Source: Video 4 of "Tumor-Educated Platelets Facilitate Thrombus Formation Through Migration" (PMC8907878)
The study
The authors isolate platelets and plasma from normal mice and from C57BL/6 mice carrying subcutaneous B16-F10 melanomas. They let the platelets move on prepared glass coverslips in vitro, track them, and compare platelets from the two sources (wild-type, WTP; tumour-educated, TEP) in buffer or in plasma. In the basic assay the platelets are given ADP, U46619 (a thromboxane A2 mimic), calcium, fibrinogen and casein; whether the plasma assays use the same mix is not stated.

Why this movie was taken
It is one of four platelet and plasma combinations, here TEPs in tumour-mouse plasma (TPL). Single panel, greyscale transmitted light; no fluorescent marker is described. Coloured lines are tracks drawn by software, one colour per tracked platelet where possible, and are not a stain. The printed clock runs from 00:00:00 to 00:02:15 over 136 frames, which is 1 s per frame if read as h:min:s; the paper does not state the interval. No scale bar is visible in the supplied frames.

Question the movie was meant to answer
How do platelets from tumour-bearing mice behave in plasma from tumour-bearing mice: do they attach, change shape, move or contact one another, and how far and how fast do they travel?

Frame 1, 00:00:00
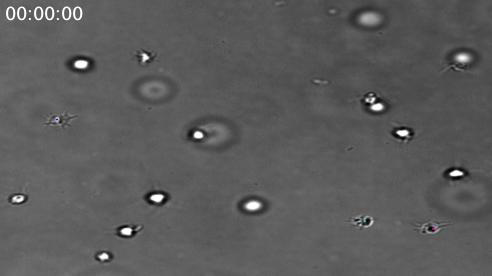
These platelets from melanoma-bearing mice, settling on coated glass in tumour-mouse plasma, are caught at mixed stages of activation; which of them hold the glass cannot be told yet. A platelet is an anucleate fragment of a megakaryocyte that circulates as a disc held by a marginal microtubule coil. From other work, agonists such as ADP and thromboxane A2 signal through G-protein-coupled receptors, raising calcium, driving actin assembly and switching integrin αIIbβ3 to its fibrinogen-binding form. The cell then rounds, extends filopodia and may fill in lamellipodia; where adhesion and myosin pulling are suitably balanced, it can polarise and migrate.

Here several platelets remain compact and strongly refractile, so probably still thick and little spread. Others carry short spikes around a bright body, and a few, at far left and lower right, are thin and low-contrast with long radiating filopodia, the most advanced here. Blurred discs are probably cells still suspended above the glass. Two platelets on the right lie against each other, and a blurred body overlies filopodia near the upper right edge; one frame cannot separate adhesion from overlap.

Mixed stages could reflect staggered landing or unequal responsiveness. Tracking will test whether attached cells crawl, merely spread in place, or drift; no movement can be judged yet.

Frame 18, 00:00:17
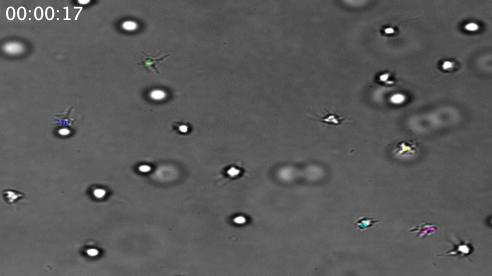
The platelets now separate into two groups: a few hold the glass, while most remain mobile. Four spiky cells, at far left, upper left and the lower-right pair, stay within about a body width, their tracks coiled beneath them while their filopodia re-form. The upper-left platelet changes most, from a bright body with short spikes to a thin cell with long filopodia within about five seconds and still so now. Actin is probably driving that spreading while integrins anchor it. A fifth, at right, has held its place since about 13 s; it is already grainy and spiky, and looks brighter now because a blurred body lies over it.

The others wander in all directions by roughly two-thirds of a body width each second. That is too fast for crawling if the clock is real time, and it fits Brownian motion of unattached cells. Several carry spikes while loose, so spikes show activation, not attachment; in other work too, platelets extend filopodia before they become immobile (PMC7281675). A compact platelet lies at changing positions beside the far-left cell, perhaps loosely tethered or one of several passers-by; stable adhesion is unproven.

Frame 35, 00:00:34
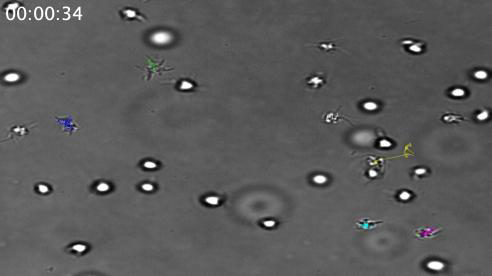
Anchored platelets are holding their sites while the attached population turns over at its edges. The upper-left, far-left and lower-right platelets stay put, still remodelling filopodia but making no net crawl. A platelet right of centre, bulky until 18 s, turns grainy and spiky in place by about 20 s and stays so, probably as actin-driven flattening enlarges its integrin contacts. Another at the right edge thins and slows over the last seconds, perhaps just landing.

The right-hand platelet proves weakly held. A bulky neighbour lies against it from 28 s, with fine processes between them at 30 s. By 31 s its site is bare and a grainy cell with a bright lobe lies about a body width away, where the neighbour had been; it reaches nearly two body widths by 33 s and stops there. This stepwise path suggests that the cell came loose, perhaps pulled by the neighbour, and caught again, though the tracker may have switched to the neighbour. Spreading thus need not mean firm anchorage. In its new place the cell extends a long process to a spiky platelet at 32 s, and a bulky one lies against it by 34 s.

The compact platelet beside the far-left cell separates by 28 s, and one touching the upper-left cell also moves off, so these contacts look transient rather than aggregating.

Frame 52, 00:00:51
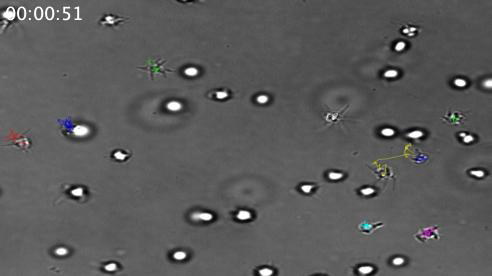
Attachment is growing while most platelets stay loose. The right-edge platelet has arrested and spread, its filopodia radiating from a fixed site, which supports the earlier suspicion that it was landing. Another is on the glass by about 40 s beside the site the earlier platelet vacated, so that spot still supports adhesion, probably through fresh integrin contacts.

The thin, long-filopodia platelet where that track now sits moves most among the attached cells. After a bulky visitor overlies it, it swings out and back between about 43 and 46 s, then settles roughly two-thirds of a body width from the jump's endpoint by 50 s. Fixed specks on the glass barely move in that time, so the shift is the cell's own. Filopodia pulling on short-lived adhesions could cause this, but slippage of a weak anchor is possible. The newly tracked far-left-edge platelet swings back and forth while staying in view, suggesting a loose tether.

The older anchored cells remodel filopodia in place. Compact platelets overlie two attached cells at about 40 and 45 s, then leave without dislodging them; another now lies against the left-hand anchored cell. No stable aggregate has formed.

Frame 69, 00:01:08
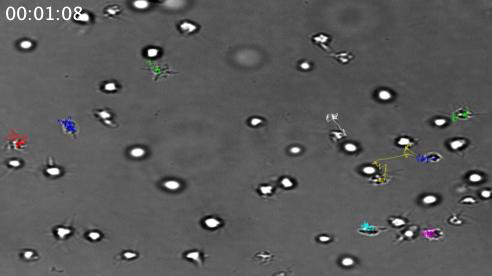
Attachment in these platelets proves adjustable: the older left-hand anchored cells still hold, whereas several on the right shift. The right-edge platelet steps about half a body width at 53–54 s, as a bulky neighbour arrives and then overlies it, and stays displaced after that neighbour leaves. A push or pull could explain this, so its site was less fixed than I said. The platelet beside the vacated spot edges right over the last several seconds, with a smoother rim toward that side, so slow polarised crawling is plausible, though slippage is not excluded. The thin platelet just left of it slips a little farther, to about a body width from the jump's endpoint by 58 s, then gains a broader, more continuous rim by 66 s, probably as branched actin fills in between filopodia.

The centre-right platelet holds until about 62 s, then comes away. The same flat, ringed cell lies progressively farther off at 63, 64 and 65 s, about a body width in all, and then swings nearby while its site stays bare. Partial detachment with a remaining tether is likely.

A bulky platelet lies beside the upper-left cell from about 60 s onward, and two are near the lower-right cell now; lasting cohesion is unproven.

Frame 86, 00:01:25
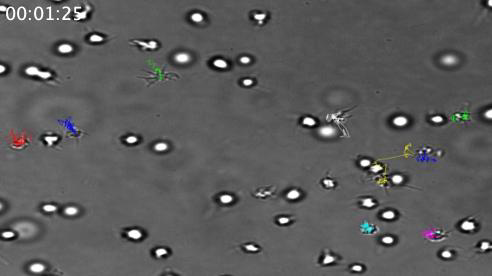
The attached platelets mostly reshape around fixed sites rather than travel, and a displaced one comes home. The centre-right site stays bare through 70 s while a spiky cell, bulky by then, hovers about a body width away. At 71 s a thin platelet lies on the original site, and it extends long filopodia there from about 74 s. A cell that swung on remaining contacts and re-landed fits best, though replacement by another platelet is possible.

The platelet beside the vacated spot doubles back by 82 s, which weakens my suggestion of polarised crawling and favours wobbling on shifting adhesions. The yellow-tracked platelet just left of it loses its broad rim by 74 s and is spiky with long filopodia by 85 s. Its lamella was probably transient, with branched actin retracting while filopodia kept probing.

The upper-left platelet also lengthens its filopodia, while its bulky neighbour has gone by 71 s and later ones leave too. Loose platelets crowd around the right-hand cells near 79 s, then largely rearrange. Contact is frequent, but no lasting cohesion is evident.

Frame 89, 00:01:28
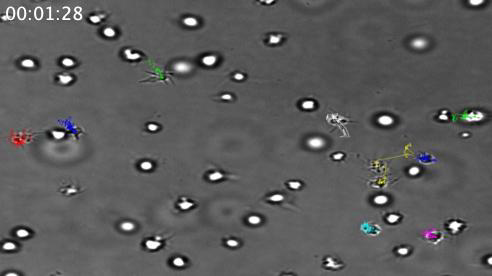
Loose platelets keep touching the attached ones, and one may be flattening beside them. Near the endpoint of the yellow-tracked cell's old jump, a bulky platelet seen at 85 s becomes spiky and then thin and grainy by 88 s while keeping its place. Spreading on fresh integrin bonds could do this, but a change of height or tilt, or a passing cell leaving a thinner one uncovered, would look similar, and three seconds are too few to call it attachment. Its filopodia approach those of the yellow-tracked neighbour, but a firm bond between them is unproven.

The centre-right platelet redirects and shortens its long filopodia without moving its body, so its protrusions turn over faster than its anchorage. The lower-right pair also holds; a smooth, curved rim on one side suggests a small lamella, without clear advance.

At the right edge, a bulky platelet arrives over the attached cell and the track stretches toward it, so a tracking switch is likelier than migration. Compact platelets at the left-hand pair still shift every second, arguing against stable aggregation.

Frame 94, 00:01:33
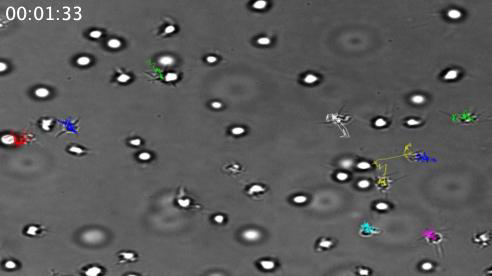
The flattened platelet beside the yellow-tracked cell does not last, while older anchors hold. A bright, bulky body is back at that site by 90 s, the thin form does not return, and by 93 s the site is empty with bulky platelets just to its left. Spreading there now looks doubtful: either a weak integrin anchor gave way, or a loose platelet only looked flat. Other grainy platelets appear at shifting places too, and height or tilt relative to focus can give that look.

The yellow-tracked cell itself stays spiky. At the right edge, the overlying platelet leaves by 91 s and the attached cell remains with its filopodia, supporting overlap rather than migration. The lower-right tracked platelet extends long filopodia by 92–93 s without clear body movement, probably by renewed actin polymerisation.

A compact platelet occupies the gap between the left-hand pair throughout, shifting less than passers-by. A loose tether is possible, though similar cells may be exchanging places; lasting cohesion remains unproven.

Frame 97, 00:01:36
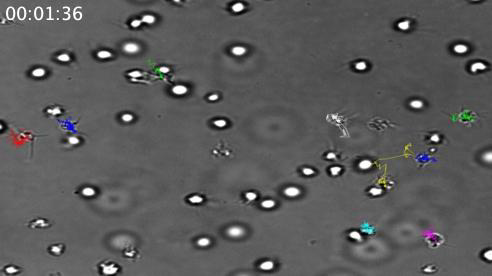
Anchorage persists in the tracked platelets while their filopodia and visitors change from second to second. The lower-right platelet's long filopodia swing to new angles and are no longer visible by 96 s, with the body still in place. Actin turnover alone would struggle to clear them in about a second, so they probably bend, pivot or lift from the glass; this tempers my attribution of their appearance to renewed polymerisation.

A loose central platelet seems to go from grainy to bright and back to grainy while drifting, which favours changing height or tilt over spreading. The new grainy form right of the centre-right cell, where a bulky one lay a second earlier, therefore cannot be called attachment yet.

A spiky platelet reaches the upper-left cell by 95 s, and their filopodia overlap at 96 s; integrin–fibrinogen bridging is possible but unproven. The compact platelet between the left-hand pair shifts away from its gap, weakening the tether idea.

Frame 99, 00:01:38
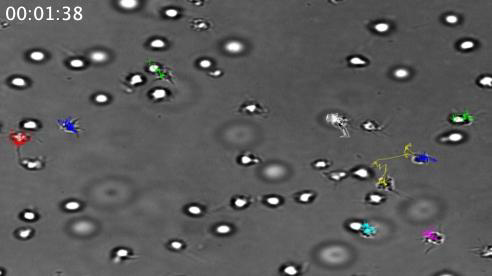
The anchored platelets keep their places while their neighbours move, and the newest contact does not hold. The spiky visitor at the upper-left cell separates within a second and lies apart by 98 s, still trailing thin processes, while the anchored cell keeps its place and filopodia. The overlap therefore involved no durable bridge, although a brief weak integrin–fibrinogen bond could have formed and broken. Most loose platelets shift leftward over the first second, by about a quarter of a body width on average, and not in the next; a brief fluid movement probably adds a little to their random wandering. The attached cells do not follow.

The grainy form beside the centre-right cell does not persist either: a bulky body lies near that site at 97 s and a spiky one at 98 s, consistent with exchange or tilting rather than spreading.

The far-left-edge cell already holds out a long process at 97 s, and a spiky platelet arrives at its tip a second later. This could be filopodial capture, but one frame cannot distinguish a bond from alignment. The lower-right platelet shows filopodia at new angles, again without clear body movement.

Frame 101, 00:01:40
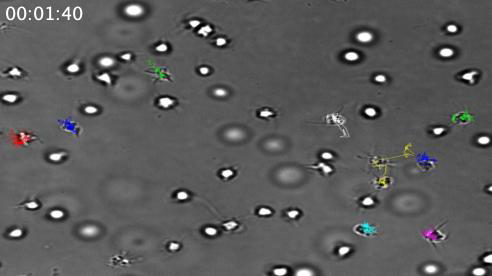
The anchored platelets keep their sites while visitors leave within a second or two, and one vacated site gains a new candidate attachment. Near the old jump endpoint beside the yellow-tracked cell, a bulky platelet arrives by 99 s, and a thin, grainy, spiky form lies there at 100 s. A process points the same way in both frames, hinting at one cell flattening, perhaps as integrins bind and actin rearranges. Tilt or exchange could look alike, and the similar form seen there at 88 s did not last.

The spiky platelet below the far-left-edge cell has moved away by 99 s, so any filopodial capture did not hold. Platelets overlying or touching the upper-left, right-edge and lower-right cells also depart without carrying those cells off.

Below centre, a long thin strand runs from one loose platelet toward another at 100 s; it could be a filopodium or membrane tether, but a physical link is unproven.

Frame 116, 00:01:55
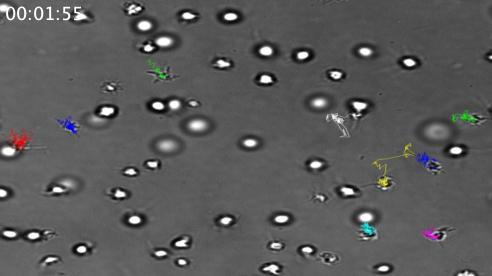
One anchored platelet comes away on the right while the other attached cells hold and new ones land. The centre-right cell keeps its site until about 108 s. From 109 s a bright, spiky body lies over and beside the site, then moves about a body width off by 115 s, close to a bulky neighbour, leaving the site bare beneath the track. The cell probably rounded up and swung on its remaining contacts, as it seemed to around 65 s, though a passing platelet could also mislead.

The right-edge, lower-right and right-hand blue-tracked cells sit right of their older tracks, but fixed specks on the glass have shifted the same way by about two-thirds of a body width since the start, so slow stage drift explains most of this. Beyond it, the right-edge and blue-tracked cells move about a further third of a body width after 108 s; a local pull on compliant adhesions could do that.

Thin, spiky platelets appear near the lower edge below centre and at lower left at about 111 s and keep their places through 115 s, probably gripping through integrins. The candidate beside the yellow-tracked cell turns bright by 105 s and is gone by 108 s, another failed attachment. The strand below centre is no longer visible by 101 s, so any link was brief.

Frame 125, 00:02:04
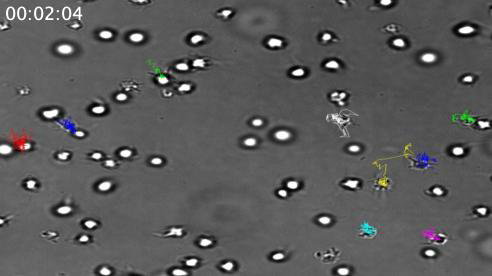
Attachment is now growing at three places away from the tracked cells. A grainy, spiky platelet left of the upper-left cell shifts about a body width by 119 s, then stays close to that site through 124 s. Others near the lower edge below centre and at lower left keep their places for all nine seconds, the lower-left one even while bulky cells lie over it at 117–118 s. A loose platelet would wander about two body widths in that time, so integrin-anchored spreading is likelier here than in earlier candidates.

The right-hand blue-tracked platelet returns to its track cluster by about 121 s, and the cyan-tracked one edges right near 121–123 s, then recovers, which fits elastic, compliant adhesions. The centre-right track follows a bulky body while its site stays bare through 119 s; by about 120–121 s a thin platelet with filopodia lies on the same place on the glass again. Re-landing of a tethered cell is likeliest, though replacement is possible.

One platelet overlies the upper-left cell at 124 s and others crowd beside it; their cohesion is unproven.

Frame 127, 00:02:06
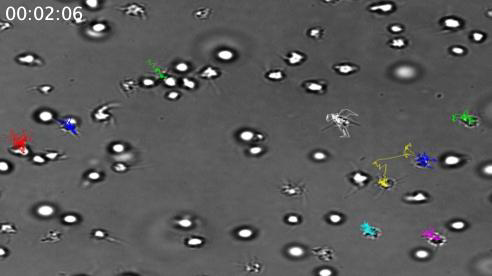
The recent attachments are holding, which supports integrin anchorage over passing contact. The grainy platelets left of the upper-left cell and near the lower edge keep their sites within a small wobble, and the thin, spiky one at lower left also stays through 126 s. By contrast, a flat-looking form between the right-edge and lower-right cells at 125 s gives way to a bright body a second later. Appearance alone still cannot show spreading, so the new grainy cells below centre remain unproven.

Several bulky platelets stay crowded at the upper-left cell, a few shifting by less than a body length. Weak fibrinogen bridging could slow their exchange, but one spiky member is already edging away.

The far-left-edge track dips toward a bright, elongated body, perhaps a visitor or a strained anchor. Fine processes surround the centre-right track at 126 s, so the platelet there is keeping its hold.

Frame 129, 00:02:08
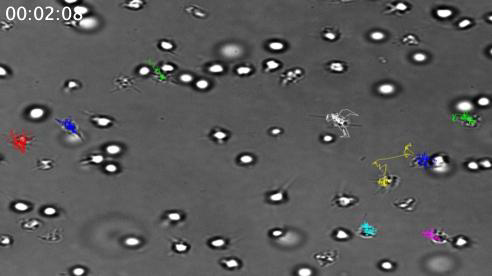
The newer attachments hold selectively while loose platelets scatter. The platelet left of the upper-left cell keeps its site and by 128 s looks thinner, with filopodia radiating all round. That probably reflects actin-driven spreading on integrin contacts, although the departure of a close neighbour also reveals more of it. Grainy cells at lower left and near the lower edge also stay, with only a small wobble. Two other grainy forms below centre do not: bright, spiky bodies lie beside their sites by 127 s, so they were probably loose cells tilting or being replaced.

The crowd at the upper-left cell loosens and rearranges within two seconds, arguing against a firm aggregate, while fine processes remain beneath that track.

The far-left-edge track returns to its cluster as the bright body leaves, so a visitor is likelier than a strained anchor. Filopodia persist around the centre-right track, so the platelet there still holds, whether it is the original cell or a replacement.

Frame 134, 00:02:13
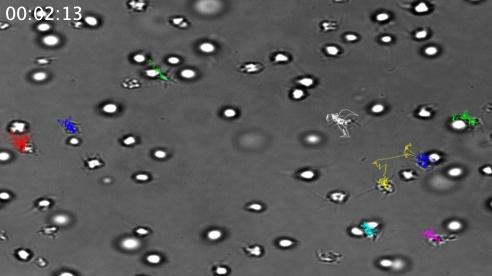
The attached platelets end this stretch still holding, and the newer ones differ in how firmly. The one near the lower edge keeps its site and by 133 s looks flatter, with a smoother rim, perhaps as a thin lamella fills in between filopodia. The one left of the upper-left cell shifts somewhat under half a body width toward that cell by 131 s and stays near there, looking more compact and grainy by 133 s. Myosin contraction or slipping adhesions could do this. It is too brief to call crawling.

Another platelet, left of the yellow-tracked cell, turns from bulky to thin and grainy at 131–132 s, then bulky again by 133 s, all within about a body width. That favours a weakly held cell rocking or lifting, although exchange is possible. Its long processes point toward the yellow-tracked cell, without a proven bond.

A spiky platelet lingers between the left-hand pair from 129 to 132 s, then lies against the far-left-edge cell; cohesion remains unproven.

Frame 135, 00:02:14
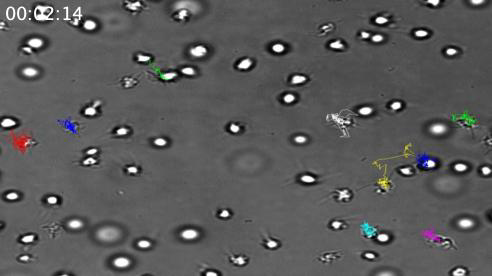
The attached platelets keep their hold for another second while their visitors scatter, so anchorage again outlasts contact. The lower-left platelet, partly bright a second ago with a bulky cell close by, is thin again with filopodia radiating all round, as it has mostly been since it settled. This was a passing flicker from rocking or a neighbour, not new spreading, and its steady position since about 112 s favours an integrin-held site.

The cell near the lower edge becomes ragged again without moving, which weakens my suggestion that a lamella was filling in. The one left of the upper-left cell also holds, with fine processes clearer, so its compact look was probably not sustained contraction. The platelet left of the yellow-tracked cell shifts slightly and is spiky again, still consistent with rocking.

The body against the far-left-edge cell has moved off or been replaced, and bulky cells clear the right-edge platelet without carrying it away. Two loose platelets newly touch near the left-hand pair; a bond is unproven.

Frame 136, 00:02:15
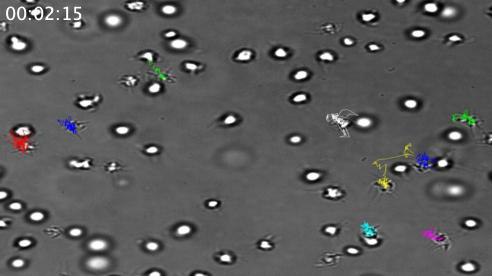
The movie ends with attached platelets keeping their sites while loose ones wander past. A bulky platelet moves off the right-hand blue-tracked cell, and another clears the upper-left cell; thin, spiky forms remain beneath both tracks, so integrin anchorage probably outlasts these brief contacts. The three newer attachments also stay put. Filopodia fan out below the yellow-tracked cell, and the lower-right cell's long process points at a new angle, with little body movement in either; bending or pivoting is likelier than growth within a second.

The platelet left of the yellow-tracked cell shifts about half a body width and its process toward that cell is no longer visible. It has nevertheless stayed within about a body width since 128 s, while freely wandering cells cover about twice that, so a weak, rocking tether still fits, with exchange possible. The touching pair near the left-hand cells may persist as one elongated body, but its identity is uncertain.

Overall, these platelets mainly attach, reshape and wobble; sustained crawling or stable aggregation is not shown, and this movie alone cannot isolate the plasma's effect.

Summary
Activated platelets settle on coated glass. In other work, integrin αIIbβ3 binds fibrinogen while actin builds filopodia and lamellipodia. Here a few cells anchor while most stay loose. The far-left and lower-right cells were already spiky and thin at 00:00, and the upper-left cell spread within about five seconds. Others attached right of centre by 00:20, at the right by 00:51, and at lower left and near the lower edge from about 01:51, with one left of the upper-left cell by 01:59. Some holds failed, at 00:31 and 01:48. Sharply focused bright bodies rose about fivefold, probably by settling, and visitors came and went within seconds.

Specks on the glass moved steadily right and down, by nearly a body width over the movie, so stage drift explains most of the net displacement of the upper-left, left-hand and lower-right cells. It does not explain the largest moves. The right-hand platelet left its site between 00:30 and 00:33 and ended nearly two body widths away; it shifted about another body width by 00:58, then stayed. The centre-right platelet came off its site at 01:03 and again around 01:49, and each time a thin platelet was back on the same place within about 8–12 s.

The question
Partly answered. These platelets attach (00:51, 01:51–02:15), change shape (00:00 versus 00:17; 01:06) and touch often (01:38, 02:06), but contacts rarely outlast a few seconds and no stable aggregate is shown. After allowing for drift, the longest-held cells make almost no net travel in 135 s; sustained crawling is not shown. Loose cells move by about two-thirds of a body width per frame, and their spread grows as the square root of time, which fits Brownian motion more than flow and should not count as migration. The three-step move at 00:30–00:33 could include a tracking switch.

Companion movies help. The other plasma combinations also show mostly loose, wandering platelets and compact, tangled tracks. Platelets from tumour-bearing mice in buffer mostly stay in place between frames, and several spread, leave longer directed tracks and join clusters. Plasma therefore seems to matter more than platelet source here, but these are single movies and assay conditions may differ. Absolute speeds need a scale and a confirmed interval: a similar platelet assay was filmed at 20 s per frame (PMC7666582), so this clock may not be real time.

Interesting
First, spiky platelets often remain loose (00:17, 01:38). Platelets on fibrinogen elsewhere also extend filopodia before they become immobile (PMC7281675). In plasma, soluble fibrinogen might occupy αIIbβ3 and weaken the grip on the glass; that is a guess. I am fairly confident of the mismatch, not the cause. Imaging JON/A, which binds active mouse αIIbβ3, alongside interference reflection would test it; so would plasma depleted of fibrinogen.

Second, attached cells mostly stay at the filopodial stage, with broad rims brief or doubtful (01:06–01:25; 02:13–02:14). On fibrinogen in other work the filopodia-to-lamellipodia transition is also only partial and is restored by activating integrins (PMC7281675), and platelets lacking Arp2/3 activity migrate less in inflamed vessels (PMC7666582). Weak integrin activation or Rac–Arp2/3 activity could therefore stall crawling here. Confidence is moderate, since thin lamellae may be invisible. Manganese or thrombin added late, with labelled actin, would help.

Third, anchorage looks elastic. The centre-right platelet apparently swings off and re-lands on the same spot (01:03–01:11, 01:49–02:00), and filopodia reorient within a frame while bodies hold (01:34–01:36, 02:15). A few basal contacts may act as tethers while free filopodia pivot and sample the surface. Confidence is moderate, because a look-alike could replace the cell and defocus could hide processes. Faster TIRF imaging of adhesions, with membrane labels to follow tethers, would separate swinging from exchange.

